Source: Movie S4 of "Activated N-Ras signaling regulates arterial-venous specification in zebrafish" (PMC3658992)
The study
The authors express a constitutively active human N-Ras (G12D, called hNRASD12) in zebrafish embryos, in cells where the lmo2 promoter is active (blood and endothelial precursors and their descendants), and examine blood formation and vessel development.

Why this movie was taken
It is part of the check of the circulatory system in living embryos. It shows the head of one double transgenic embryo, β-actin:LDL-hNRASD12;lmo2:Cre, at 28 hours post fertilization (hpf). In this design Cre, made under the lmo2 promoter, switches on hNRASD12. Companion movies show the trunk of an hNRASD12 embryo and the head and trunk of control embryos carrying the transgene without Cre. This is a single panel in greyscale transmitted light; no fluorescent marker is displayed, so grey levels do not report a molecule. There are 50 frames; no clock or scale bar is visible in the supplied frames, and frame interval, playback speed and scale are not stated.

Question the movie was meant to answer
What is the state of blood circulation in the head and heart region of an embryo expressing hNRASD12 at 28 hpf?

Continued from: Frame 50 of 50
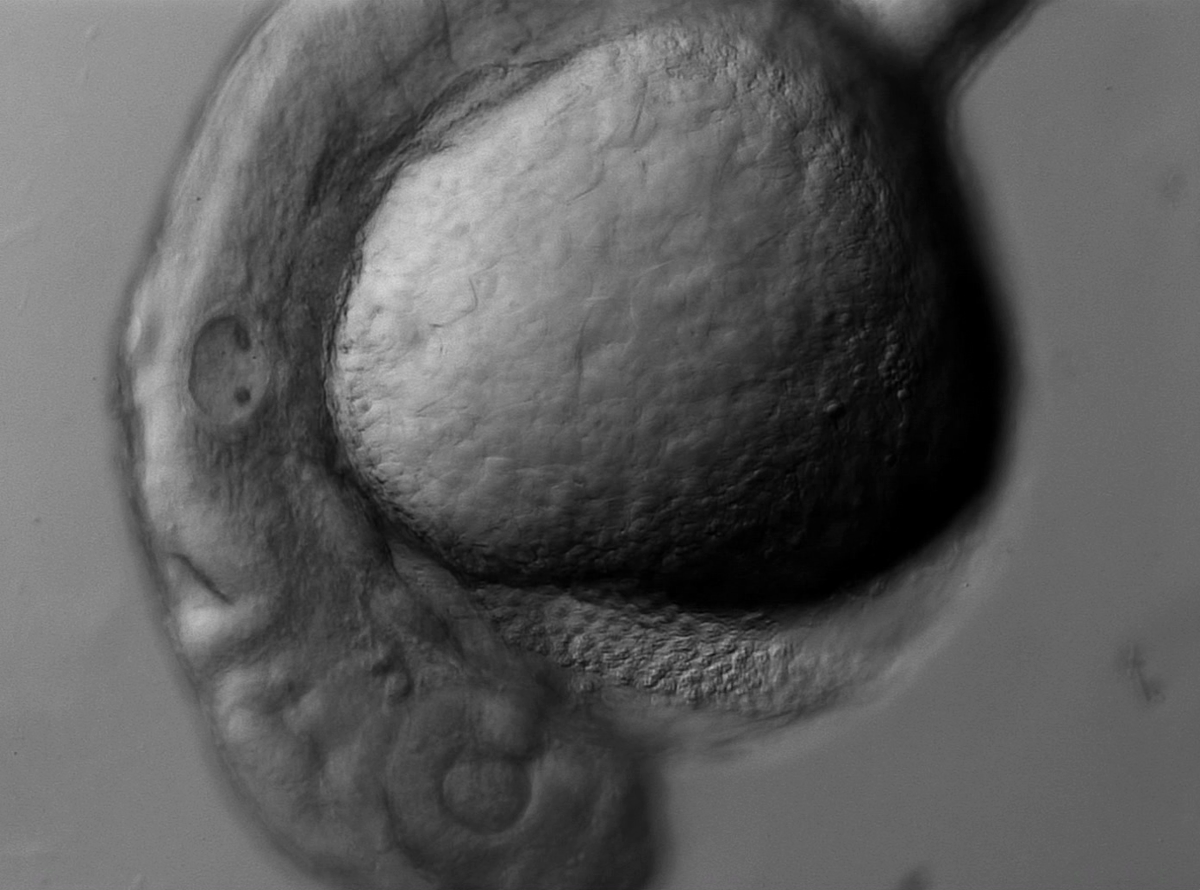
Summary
At about 28 hpf, the zebrafish heart should be pumping primitive red cells out through the aortic arches and receiving them back across the yolk. Here, lmo2-driven Cre is expected to switch on N-Ras G12D in blood and endothelial precursors.

The heart beats throughout: the wedge of tissue between eye and yolk contracts and relaxes six times, at about frames 9, 17, 24, 32, 39 and 47, or once every 7.6 frames. Yet no blood cells visibly stream through the head or across the yolk in frames 1–50. The pebbled cells ahead of the yolk keep their neighbours, so they are probably anchored hatching-gland cells rather than pooled blood. Small bodies at the yolk margin facing the ear also stay put. Brain, eye and ear stay well defined, without spreading opacity, and the embryo makes only a slow, slight shift.

In the control head movie, cells stream over the yolk, past the ear and into the heart. In the companion hNRASD12 trunk movie, rounded cells, probably blood, lie packed and nearly still between notochord and yolk extension, where the control trunk has two moving streams. Blood held in the trunk, incomplete vessels, or both fit this best; a stopped heart does not. Weak output is not excluded, and clear plasma could have moved unseen.

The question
The movie answers largely. This hNRASD12 embryo has a rhythmically contracting heart but no visible blood-cell circulation in the head or over the yolk near the heart. The six contractions show the first; the unchanging yolk surface, region beside the ear and yolk-margin bodies in frames 1, 15, 29, 36 and 50 support the second. The control movie makes it unlikely that flow was simply invisible. The movie does not give the heart rate, because the frame interval is unknown, or the volume pumped. It cannot show whether blood release or vessel continuity is at fault, or prove that N-Ras G12D is the cause. Several embryos per group and blood and vessel markers are needed for that.

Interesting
1. The heart region repeats every 7.6 frames here, but only about every 20 frames in the control head. If both movies share a frame interval, this heart beats faster; a different frame rate or temperature, or undersampling of a fast beat, would also explain it. I am confident of the frame counts but not of a rate difference. Recording times would test it.

2. The eye shows no obvious dark pigment, although wild-type retinal pigment is normally appearing by this age. The control eye is equally unpigmented, so PTU treatment or a shared pigment background is likelier than an effect of N-Ras. Roughly three ear lengths separate ear and eye in both embryos, which argues against a large delay as the reason for missing flow. Staged siblings and treatment records would confirm it.

3. A pale, membrane-bounded space extends beyond the probable hatching gland. It could be ordinary pericardial space or early oedema from poor circulation. It does not visibly swell during the movie, so my confidence in oedema is low. Measuring it in matched views and at later ages, with a hatching-gland marker, would help.

4. The otolith farther from the eye looks elongated, while the other is rounder; both are round in the control. Viewing angle, or fusion of seeding particles, could explain this. I am fairly sure of the shape but not its meaning. Focus stacks of both ears would test it.

